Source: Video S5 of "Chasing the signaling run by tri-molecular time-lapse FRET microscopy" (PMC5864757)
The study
The authors use time-lapse FRET microscopy to follow interactions among three fluorescently tagged proteins in living cultured cells after a stimulus, and compare the signal with what the cells do.

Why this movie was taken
It tests one protein trio. Human prostate DU145 cells were transiently transfected with ECFP-Smad4, EGFP-WWOX and DsRed-monomer-p53 and treated with hyaluronan. ECFP is excited; if the proteins are close enough, energy passes to EGFP and then to DsRed. The single panel merges bright field (grey) with corrected FRET signal (FRETc), which appears to be the red overlay; more signal is read as more three-protein complex. Transfection is transient, so cells may differ in expression. The authors warn that floating dead cells give false positive signal. Widefield inverted microscope; scale bar 50 µm. There are 75 frames; the clock at lower left is overprinted and not reliably legible, and the frame interval is not stated.

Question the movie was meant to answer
Does the three-protein FRET signal change over time under hyaluronan, where in the cells, and what happens to the shape and survival of the cells?

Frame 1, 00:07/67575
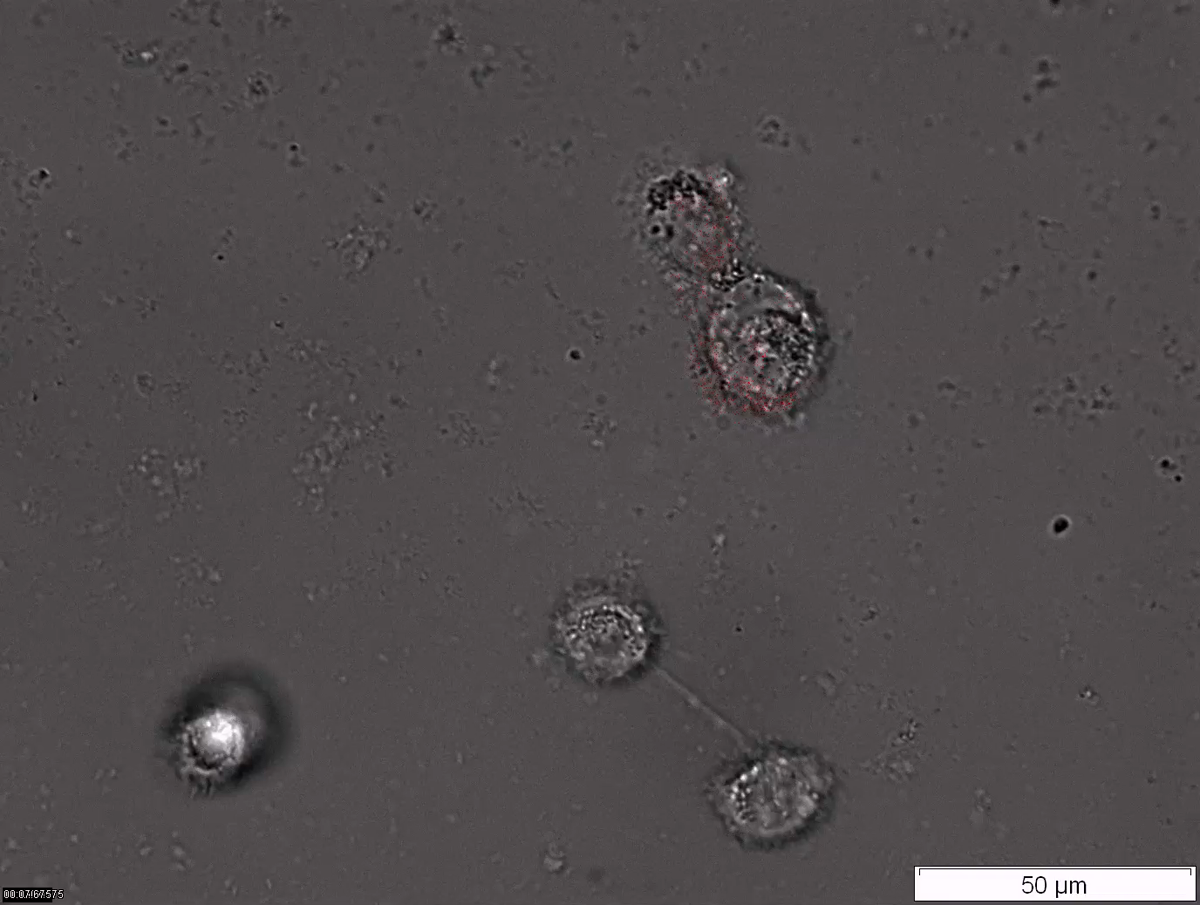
These are DU145 prostate cancer cells carrying three tagged proteins: Smad4, the shared partner of receptor-activated Smads in TGF-β signalling; WWOX, a tumour suppressor whose WW domains bind partner proteins; and p53, the stress-responsive transcription factor. In other work, hyaluronan acts through surface Hyal-2 to recruit WWOX and Smad4 and drive them toward the nucleus, and too much of this signalling can kill cells. The experiment asks whether p53 joins them, since energy should pass from Smad4 through WWOX to p53 only when the tags lie within nanometres of each other.

At the start, the complex appears weak and restricted to two touching cells. Their FRETc is speckled, mostly in the cytoplasm and strongest along one outer margin of the larger cell, with no clear nuclear accumulation. Two other cells, joined by a thin, straight strand, show no evident signal; they probably express too little of one or more proteins, though absent binding is also possible. The strand could be a leftover division bridge, a nanotube or a retraction fibre. All the cells are compact for DU145, which normally spreads flat, so adhesion is already limited. A fifth, separate cell is highly refractile and rounded, with a spiky fringe, so it is probably poorly attached, but one frame cannot distinguish mitosis from dying.

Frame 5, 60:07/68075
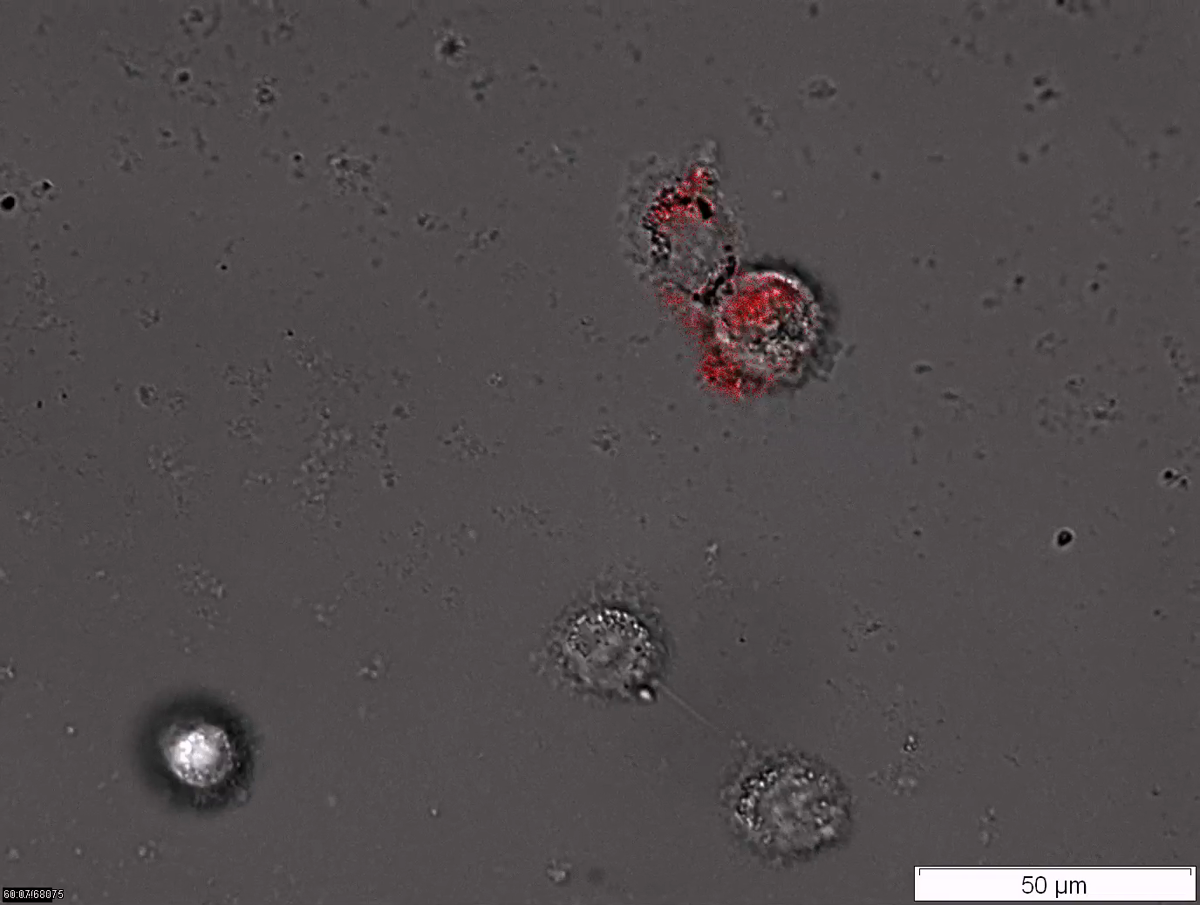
The touching pair now seems to assemble much more of the Smad4–WWOX–p53 complex, but not steadily. Their FRETc fades to almost nothing midway, returns first inside the larger cell, then rises sharply in both, so the faint starting signal was probably close to the detection limit. The larger cell now carries it in its central body and along its outer margin; the smaller cell carries it mainly at the end away from its partner. The central signal may lie over the nucleus, but widefield cannot separate nucleus from overlying cytoplasm. Already expressed proteins probably came together under hyaluronan, although rising expression or a focus change could contribute. As its signal returns, the larger cell also pushes out a small pale bleb on the side away from the flank, an early sign of a disturbed cortex, but both cells remain attached and intact, so the rise precedes any obvious death.

The strand-linked cells still lack signal. Their tether thins, the small bead on it slides toward one partner, and by 60 the strand barely reaches that cell. A separate, brighter bead has appeared at the other cell's margin beside the tether's base, perhaps a membrane remnant. The isolated cell rocks without flattening or dividing, which favours poor attachment over mitosis. It too lacks FRETc, so rounding alone does not create signal here.

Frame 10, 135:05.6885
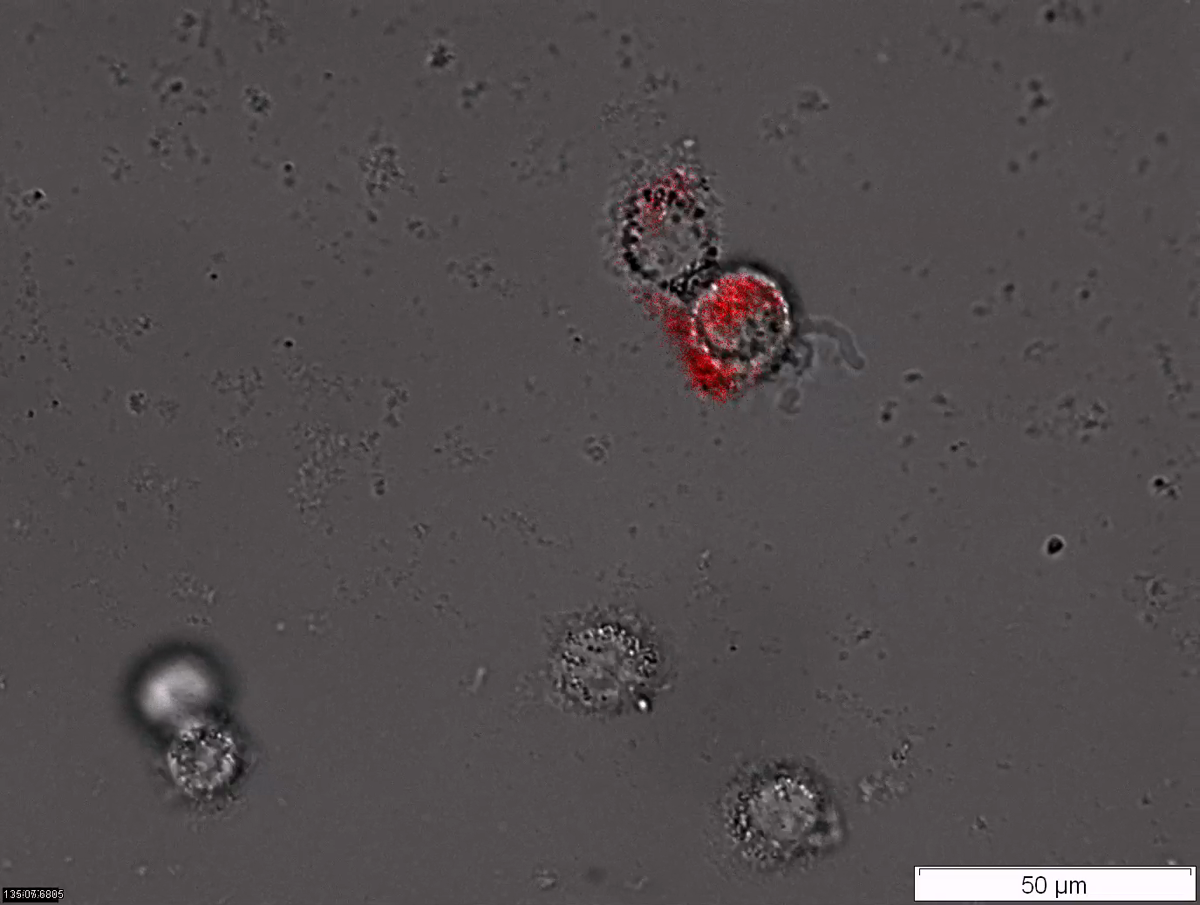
The larger cell of the touching pair keeps its Smad4–WWOX–p53 complex, while its smaller partner appears to lose some. FRETc dips in both at the same time, suggesting a shared focus or detection effect, then recovers strongly only in the larger cell's central body and flank. The larger cell's small early bleb gives way to thin, winding membrane protrusions on the side away from the flank signal. They could be blebs or extending tubules, signs of a disturbed cortex, but the cell remains attached and intact, so this is not evident death.

The tether between the unlabelled cells lets go at one end: its free tip, carrying small beads, is halfway back at 75 and gone by 90, so it probably recoiled under tension into the other cell. The bright bead at that cell's margin stays where it was. My reading of the isolated rounded cell needs correcting: a second body emerges beneath it, so either two stacked cells slid apart or it divided vertically; no furrow is visible to decide. Neither carries FRETc, yet a drifting particle briefly does, consistent with the authors' false-positive warning.

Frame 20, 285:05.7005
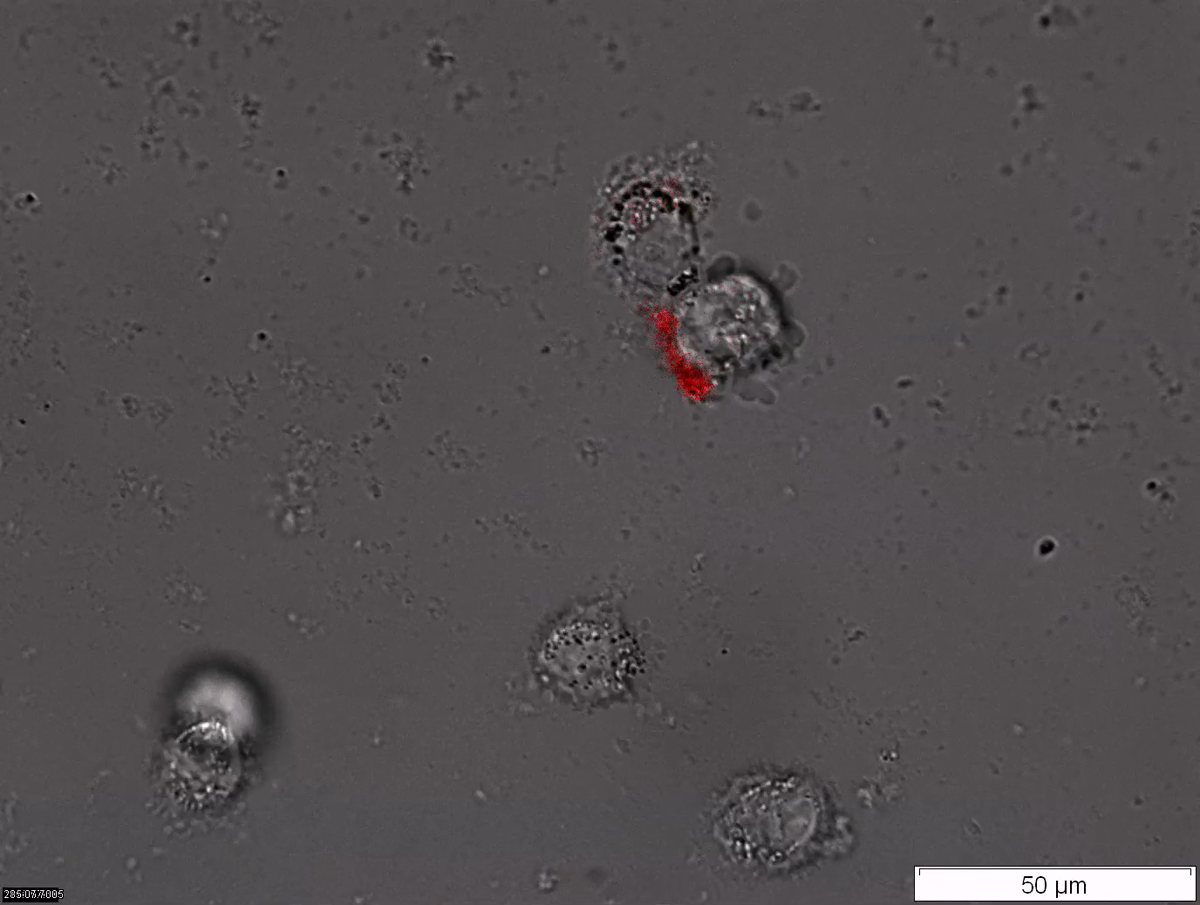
The larger cell of the touching pair loses detectable Smad4–WWOX–p53 complex from its central body but keeps it in the flank. The central FRETc dims early, flickers at a low level and finally disappears, while the flank stays strong, so bleaching or a detection change across the whole field cannot by itself explain the loss. The complex may come apart or move out of the body, though rounding could also lift the body out of focus. The flank may be a thin, still-attached lamella, or an adhering cell fragment giving false signal.

As the signal fades, this cell blebs. Its long protrusions give way to rounded lobes that change along the free margin, probably where contractile cortex pushes weakly anchored membrane outward. That fits stress or early death, but the cell stays attached. Its smaller partner holds weak FRETc through most of the interval, dipping at 180 and again at 285, when the larger cell's flank also weakens, so a smaller shared fluctuation may be superimposed.

In the stacked pair, the lower cell spreads somewhat while the refractile one shifts around above it, still in contact, so the lower cell at least seems viable. Neither carries FRETc.

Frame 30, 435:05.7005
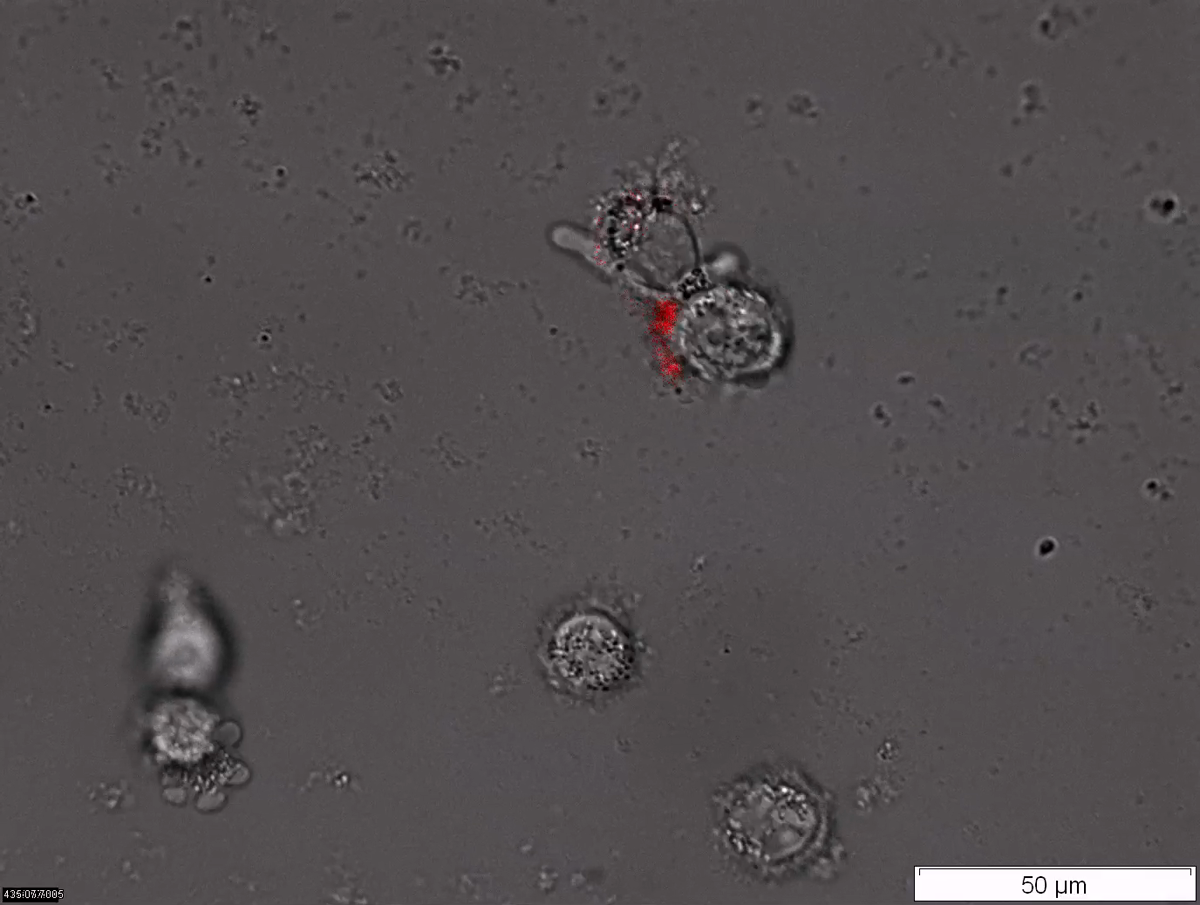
The touching pair twice loses nearly all its Smad4–WWOX–p53 signal, at 375 and again at 420, and regains at least part of it within one interval each time. Body, flank and smaller partner go dark together while their granular cytoplasm stays in place, so a shared focus or detection effect probably contributes, although synchronized unbinding is possible. It also means a single low frame cannot be read as loss of the complex.

The larger cell also shifts signal locally. FRETc flickers back weakly in its body, so I was wrong to treat the earlier loss as final, strengthens into an arc as the flank weakens, then disappears from the body again, leaving a shorter flank patch. Local binding may change, but this cell is tilting and blebbing, so a changing focal height could produce much of that pattern. A long, smooth, bleb-like protrusion ends up projecting beside the smaller partner, probably from it, though it could run beneath it from the larger cell.

In the stacked pair, the lower cell retracts into a compact sphere beside a granular, blebbing mass, so its earlier spreading did not last. The upper cell becomes teardrop-shaped. Neither shows FRETc, so cells here can bleb without detectable complex; death is possible but unproven. One formerly tethered cell also rounds up, suggesting that stress or weakening adhesion is shared.

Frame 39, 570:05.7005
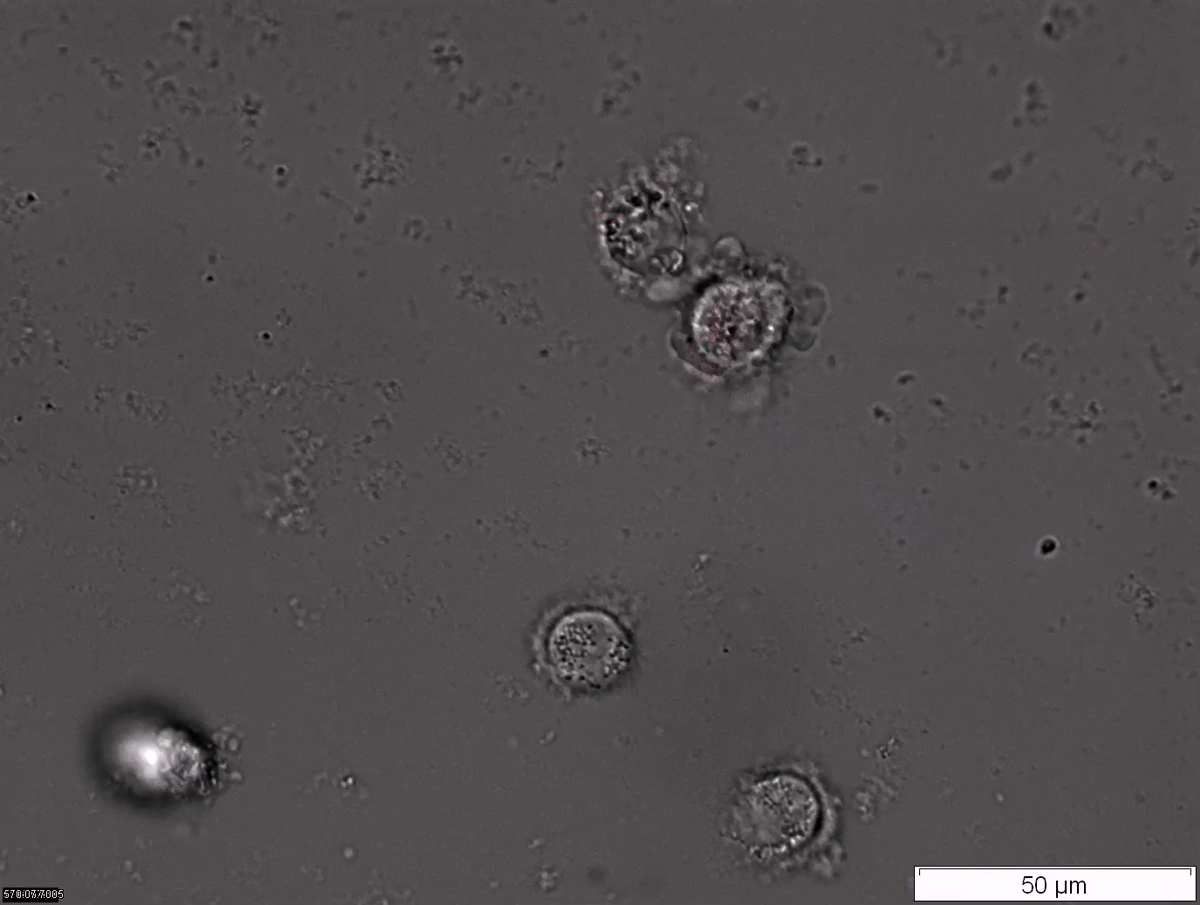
The touching pair keeps blebbing vigorously while its Smad4–WWOX–p53 signal swings up and down in both cells together. FRETc surges, nearly vanishes at 480, returns, falls to a remnant at 510, then comes back strongly for three intervals in the larger cell's body and flank and across the smaller cell's granular region, before falling to traces. These repeated recoveries argue against simple bleaching or permanent loss of the complex. Since flank, body and partner rise and fall together again, a shared focus or detection effect is increasingly likely, although synchronized binding remains possible.

Both cells, and especially the larger one, repeatedly make and lose long, smooth protrusions or rounded lobes. That turnover probably needs working actomyosin and ATP, so they are stressed but probably not dead. The smaller cell also loses its clear swelling and becomes coarsely granular.

In the stacked pair, the upper cell pivots and ends overlapping its blebbing partner, which seems to anchor it. Both still lack FRETc, as do the formerly tethered cells, which are now both rounded.

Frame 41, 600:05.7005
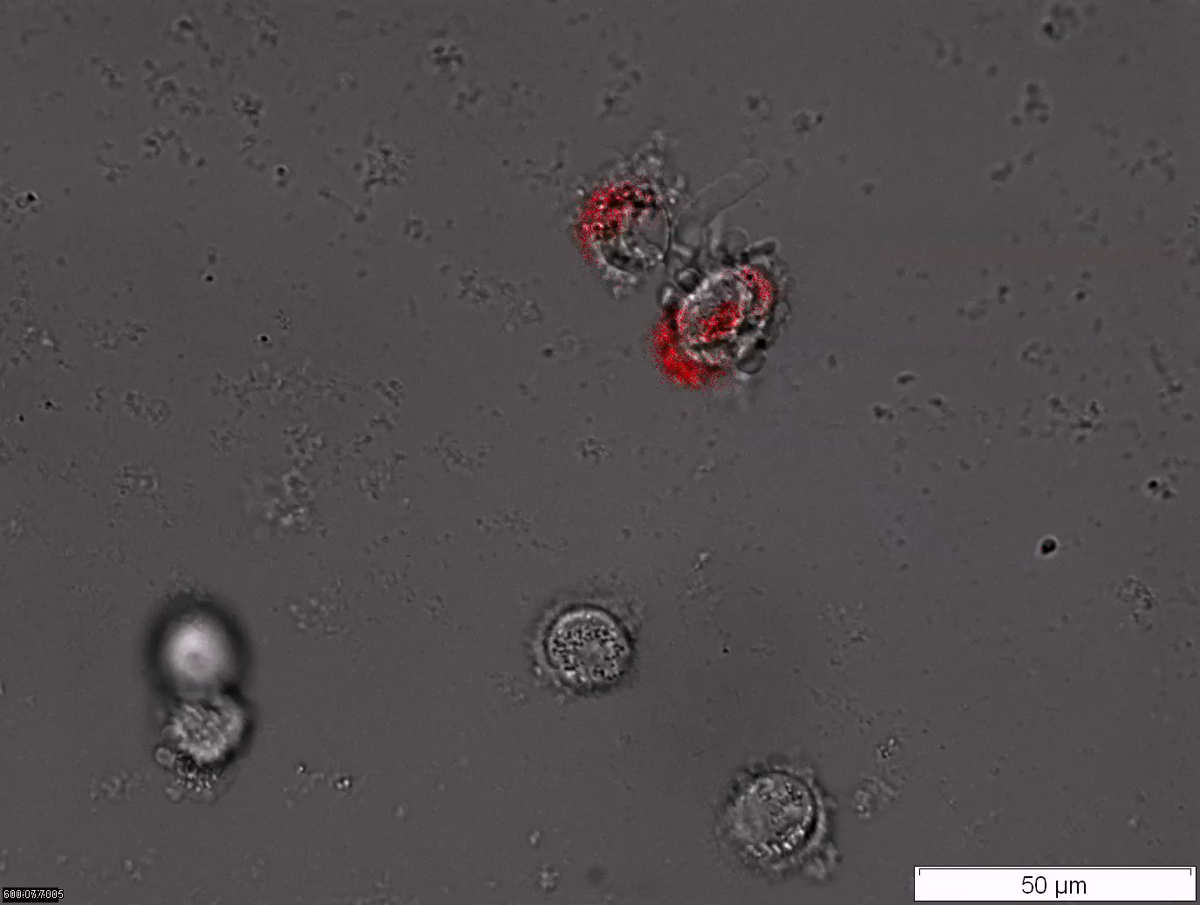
The touching pair regains strong Smad4–WWOX–p53 signal, but not in step. The larger cell recovers first, in its body and flank, while its smaller partner shows only speckles. The smaller cell then brightens on the side away from its neighbour as the larger cell's signal strengthens in the flank and shrinks in the body to a central patch and an arc. I leaned too far toward one shared focus or detection effect: that alone cannot explain this timing, although each cell's tilting still could. Local complex assembly or redistribution is the alternative.

The larger cell replaces its broad lobes with small blebs, and a long, clear protrusion appears between the two cells. The smaller cell again has a smooth, clear region, so its granular state was reversible. Such remodelling still favours stress over completed death.

The stacked pair swings around its granular, blebbing base, probably its remaining attachment. It and the rounded, formerly tethered cells still lack FRETc, so rounding alone does not produce this signal.

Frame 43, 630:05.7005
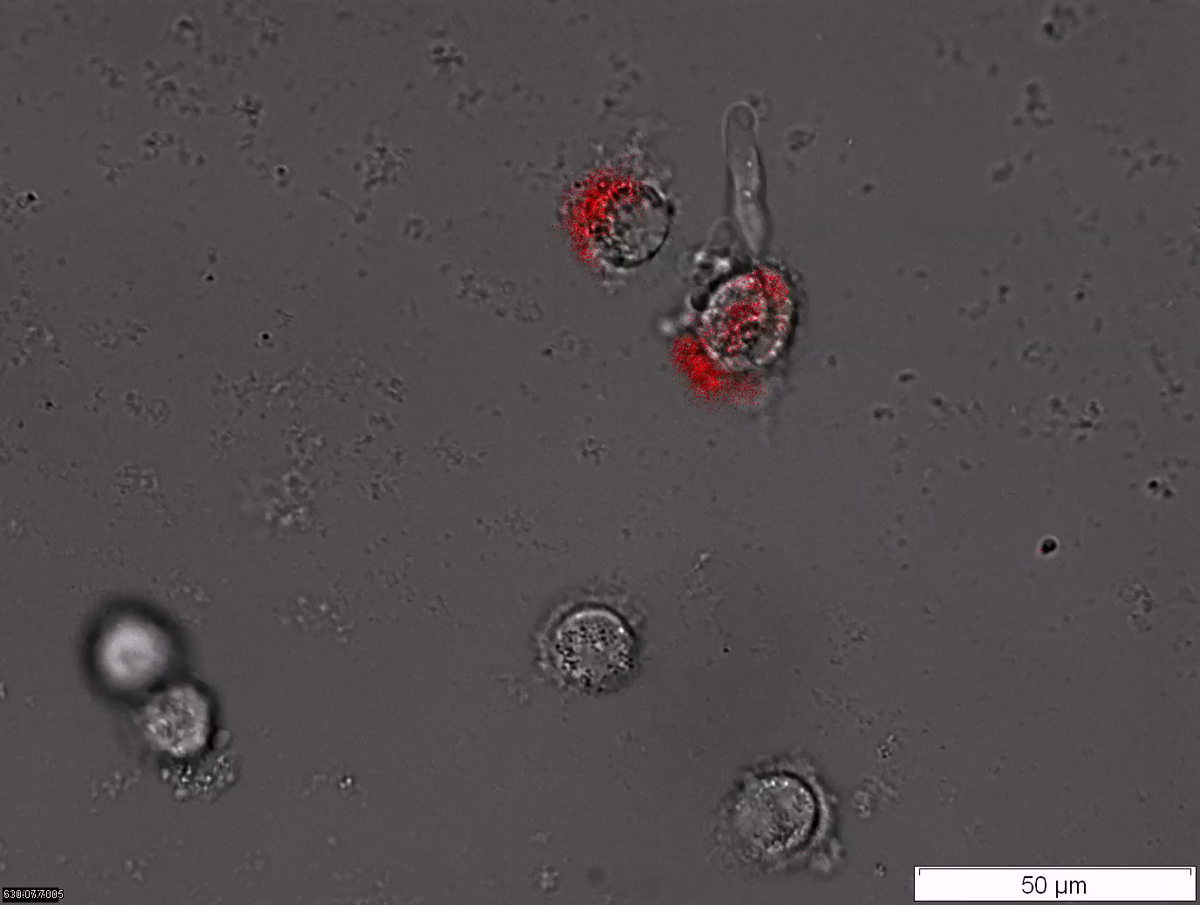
The formerly touching cells pull apart while both keep their Smad4-WWOX-p53 signal, so contact does not seem necessary to maintain it. A rounded swelling briefly fills the space between them, then gives way to a gap and a cluster of blebs on the larger cell. That cell now bears a smooth protrusion nearly 30 µm long, containing granules and so probably cytoplasm driven outward by cortical contraction. The protrusion has no evident FRETc: the complex may be retained in the body, or the projection may hold too little to detect.

FRETc spreads across the smaller cell's outer side, beyond its rounded contour. In the larger cell it persists in the flank, body and arc, though the central patch becomes more diffuse. Peripheral cytoplasm therefore remains a major signal site, without proof of nuclear accumulation.

The stacked pair tips together, then swings to the other side of its granular base, strengthening the case for a flexible anchorage. It and the other rounded cells still lack FRETc.

